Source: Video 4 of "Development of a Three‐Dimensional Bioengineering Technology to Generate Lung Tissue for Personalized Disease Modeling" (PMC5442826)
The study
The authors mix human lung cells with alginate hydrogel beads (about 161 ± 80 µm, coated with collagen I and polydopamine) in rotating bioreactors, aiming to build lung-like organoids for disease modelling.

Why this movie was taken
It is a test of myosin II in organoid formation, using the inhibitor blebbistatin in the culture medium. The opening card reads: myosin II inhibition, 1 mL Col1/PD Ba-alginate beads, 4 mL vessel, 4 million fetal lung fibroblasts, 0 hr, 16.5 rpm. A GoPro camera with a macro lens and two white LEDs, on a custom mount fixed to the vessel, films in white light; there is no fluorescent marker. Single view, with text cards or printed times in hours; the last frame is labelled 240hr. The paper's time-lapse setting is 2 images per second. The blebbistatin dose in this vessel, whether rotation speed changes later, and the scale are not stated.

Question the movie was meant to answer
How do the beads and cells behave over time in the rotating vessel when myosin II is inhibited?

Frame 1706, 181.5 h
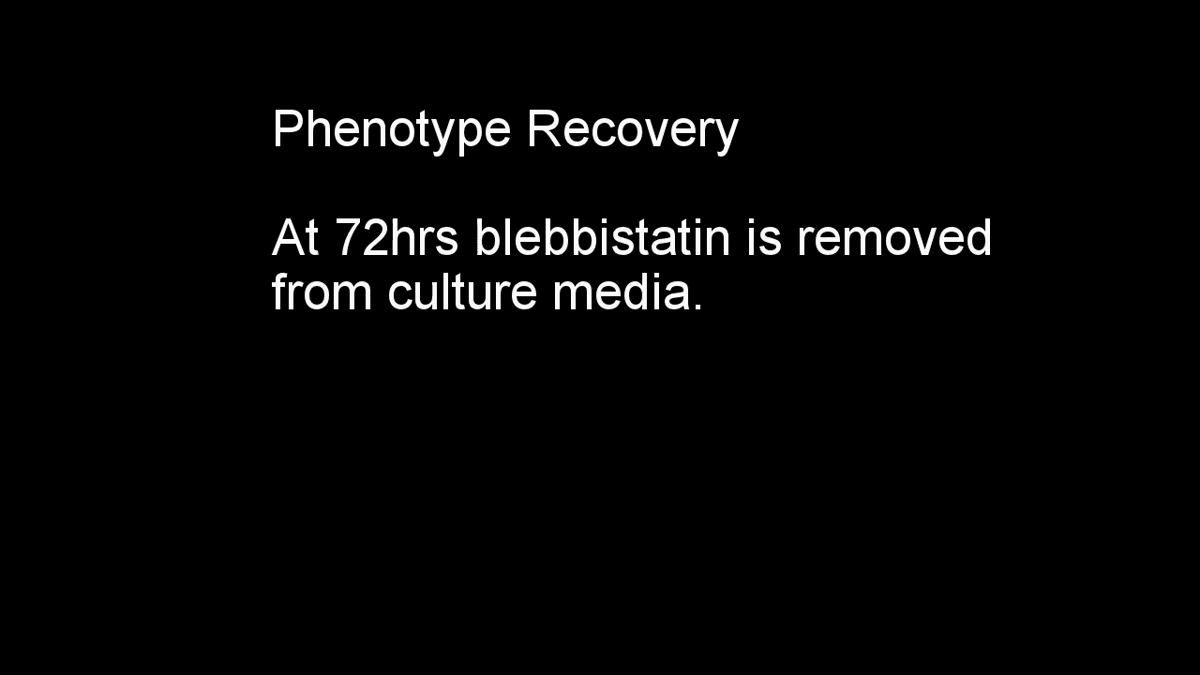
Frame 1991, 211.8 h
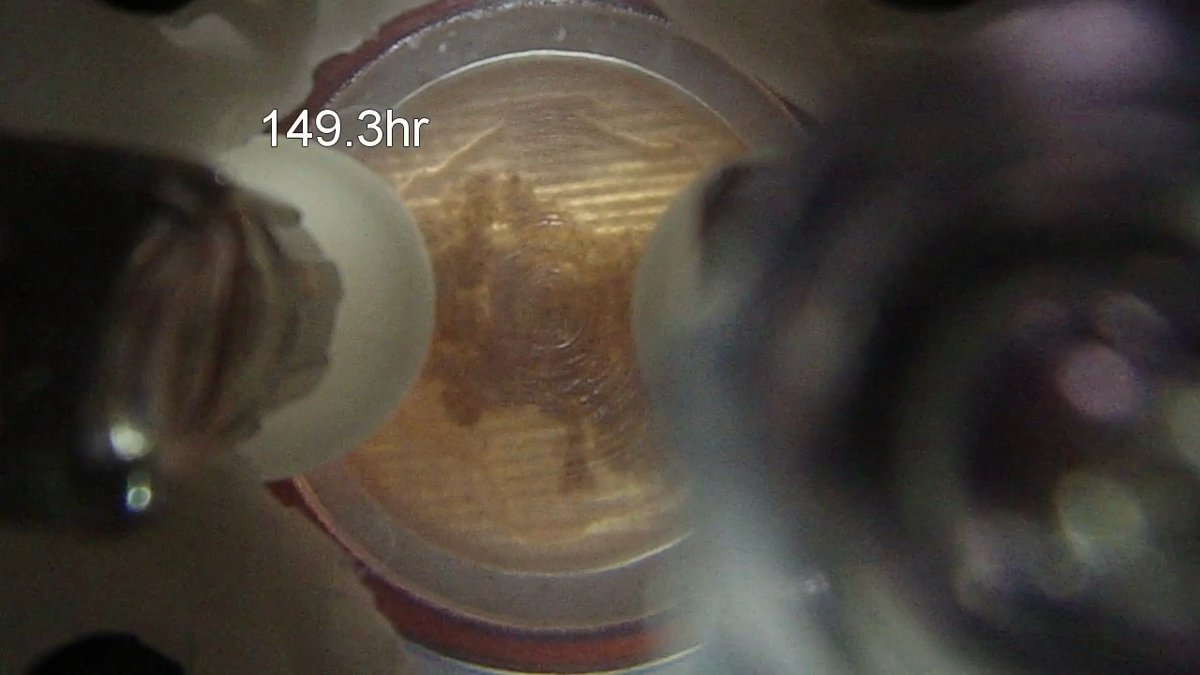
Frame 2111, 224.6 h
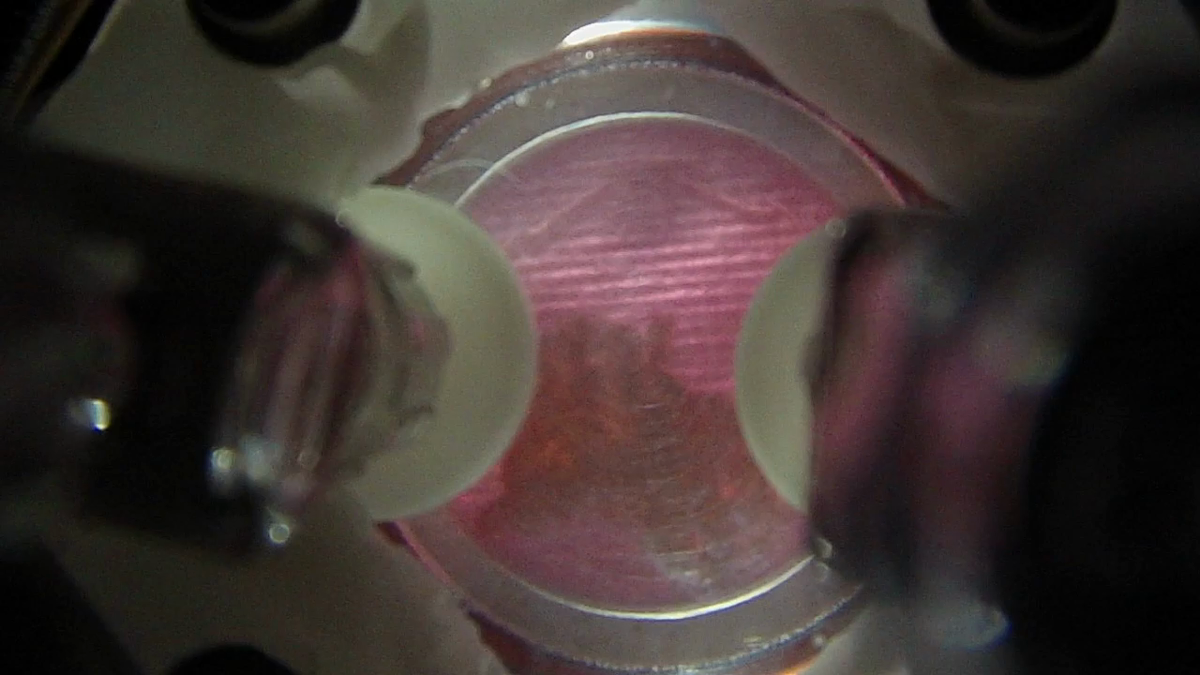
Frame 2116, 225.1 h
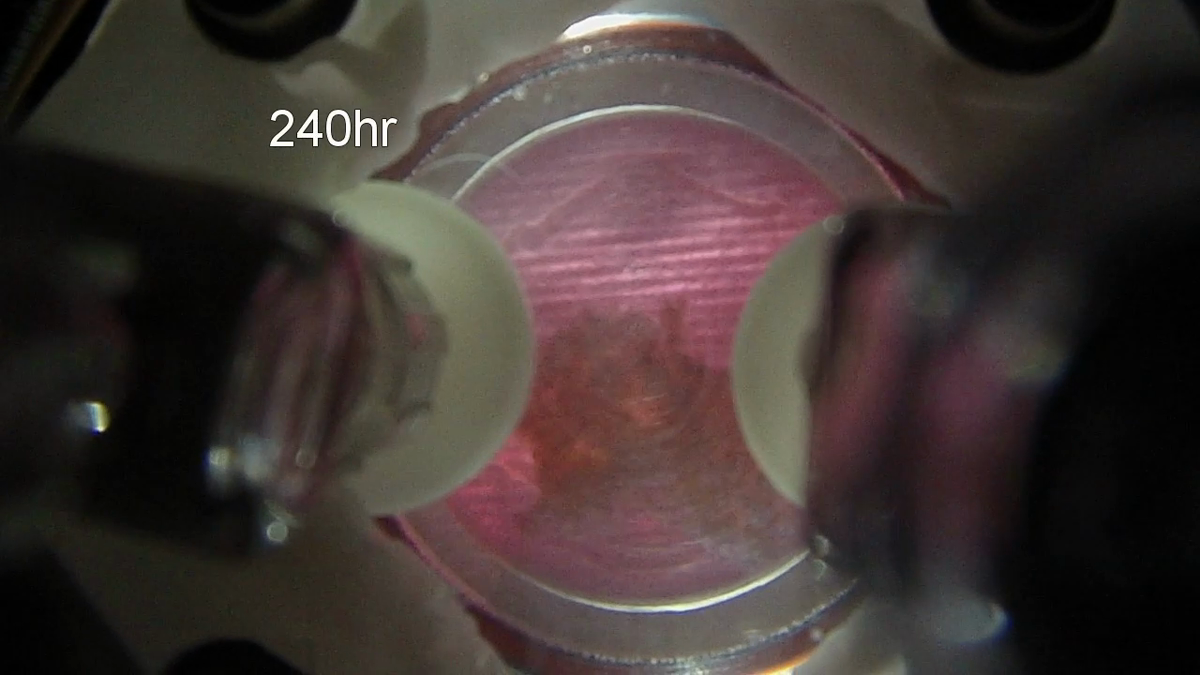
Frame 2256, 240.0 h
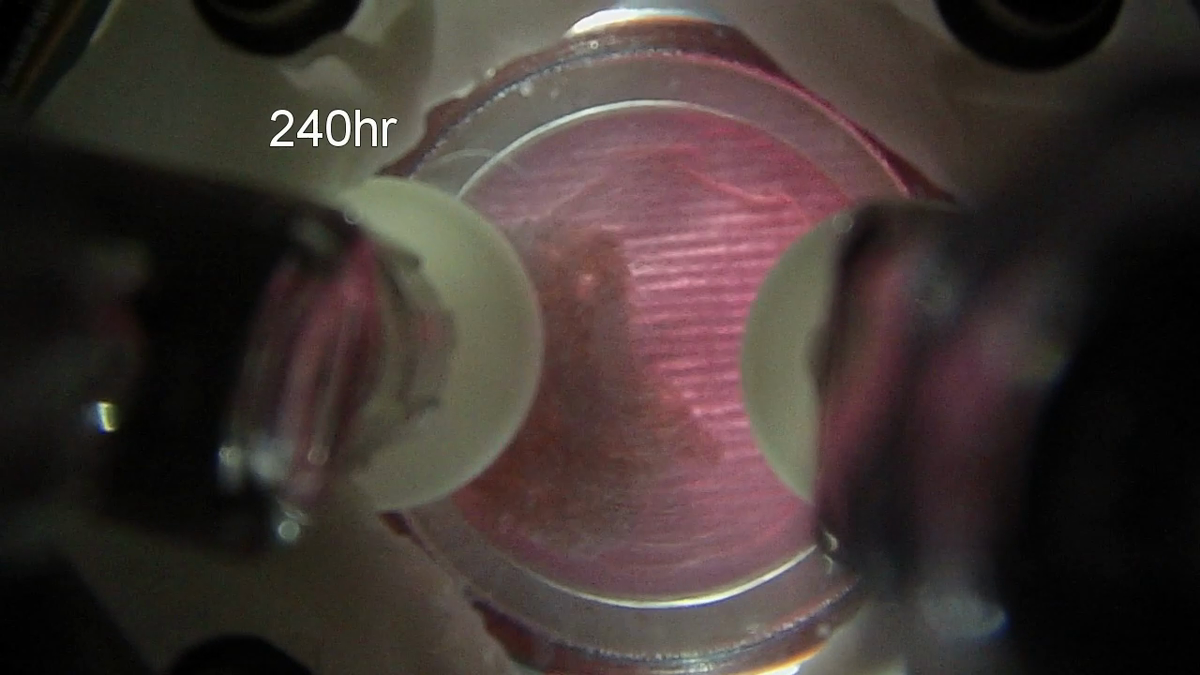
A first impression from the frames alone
The tissue-like mass is released and becomes a free tumbling body. Frames: at 144 to 152 hr the lobed body keeps station through turns. At 240 hr one dominant mass travels to the lower vessel, up and over once per turn, with clear medium elsewhere. Inference: renewed myosin II tension could peel a linked tissue off the vessel face, as contracting sheets and gels can detach from supports. Handling at the apparent medium exchange could also have dislodged it. Either way, loss of wall attachment and not obvious shrinkage is the main visible difference at the end.

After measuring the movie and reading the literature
Stuck bead-and-cell mass later circulates freely
In one vessel, a mass of beads and lung cells that stayed fixed at 144-152 hours was circling freely at 240 hours, but the release was not filmed and fresh medium and a changed setup probably came in between, so the cause cannot be told.

What is not tested comes first. The release happened in an unfilmed 88 h gap, in one vessel, with no parallel vessel kept in blebbistatin. Its cause cannot be decided from this movie.

The before-and-after difference is real. The camera turns with the vessel, so a mass fixed to the vessel looks still and a loose one circulates. The picture sways once per turn at 144, 149.3, 152 and 240 h, so rotation was on. I tracked patches on the mass outline beside scratches on the vessel. In all three segments from 144 to 152 h the outline moved about as little as the scratches (medians 1.0-4.1 against 1.4-3.2 px). At 240 h the same test found the mass moving 7-26 px while the scratches stayed at 3.2 px. One connected mass then circled 3.9 times in 144 frames, once per vessel turn.

Free circulation is the ordinary state: the one uninhibited time series shows it from 0.7 to 13 h, and the paper draws a single orbiting bolus at 4 rpm. The unusual part is the fixation. By eye, clumps still shifted at 20-20.5 h and the pattern was steady from about 21 h under the inhibitor, though my measurements at 48 h are weak.

Handling is the simplest account of the release. The medium goes from yellow to pink and the large object at right is gone or moved. The outline also differed between 30.9 and 48 h, before the 72 h washout, across another colour change. And the mass was still fixed, with an unchanged outline, 72-80 h after the drug was removed. Against this, no handling is recorded, an apparent medium change by 144 h did not leave the mass free, and the 48 h mismatch may partly be focus or rearrangement.

Returning tension is not excluded. In the paper's wells controls shrink from the wall and 25 uM blebbistatin prevents it, and blebbistatin can wash out slowly. Tension may have weakened the hold before flow finished the job; anchored fibroblast gels are themselves freed by flushing. Cell death in spent medium and wedging between the faces also remain.

The authors label this footage 'Phenotype Recovery', but the text discusses only slowed or blocked contraction, and no figure I opened plots this vessel. Shrinkage cannot be judged, because ports hide part of the mass. Continuous filming with an identically handled vessel kept in inhibitor would settle the cause.

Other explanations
1. Restored myosin II tension peeled the mass off, alone or by weakening its hold (about 25%). For: washout came first; the mass is cohesive at 240 h with no obvious dark footprint left; in the paper's wells controls shrink from the wall while 25 uM blebbistatin prevents shrinkage. Slow washout could explain the delay, because blebbistatin aggregates stick to surfaces and redissolve slowly (PMC4886532). Against: still fixed 80 h after washout, outline unchanged 144-152 h, no edge retraction seen; no stable-inhibitor arm.
2. Loss of adhesion through ageing, acid medium or cell death (about 12%). For: yellow medium at 149-152 h, ten-day culture. Against: the mass stays cohesive, whereas poorly bound clumps are described as fragile. No viability readout.
3. Wedging between vessel faces or at a port rather than adhesion, later freed (about 8%). The face-on view cannot separate these.
4. Artefact: stopped rotation, repeated frames or drift. Rejected: sway continues and scratches serve as a fixed reference.

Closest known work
PMC5442826 (source, opened; nearest): same vessel type and cells; uninhibited organoid circulates freely at 4 rpm, and blebbistatin blocks contraction in wells. It does not describe fixation and later release. What is left as new is one before-and-after instance of release, cause unknown.
PMC6650198 (opened, passages): anchored fibroblast-collagen matrices build tension and recoil on release; release is deliberate, by lifting and flushing, which shows fluid handling frees such tissue. No blebbistatin in passages seen.
PMC6702460 (opened, passages): fibroblast gels adhere to wells; cited work detaches them by pipetting.
PMC4886532 (opened, passages): blebbistatin precipitates and washes out poorly; bears on delay only.
PMC13274700 (not opened; abstract): fibroblast sheets contract upon detachment.
Nine searches returned no rotating-vessel case of release after blebbistatin washout; open-access titles and abstracts only.

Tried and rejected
Stopped vessel or drift: rejected. 180-degree remount for the 30.9-to-48 or 48-to-144 h change: flipped match 0.42 and 0.38, about the same as unflipped, so no support but other remounts are not excluded. Shrinkage by area: abandoned, occlusion and crop. Self-correlation as sole proof of fixation: abandoned, reads high at 0 h and in s002; replaced by patch tracking. In a check the 20.5 h vessel patch was itself badly registered (p90 28.6 px), so that segment is not used. First median run failed on memory, redone in a check. Hue maps separated mass from medium poorly.

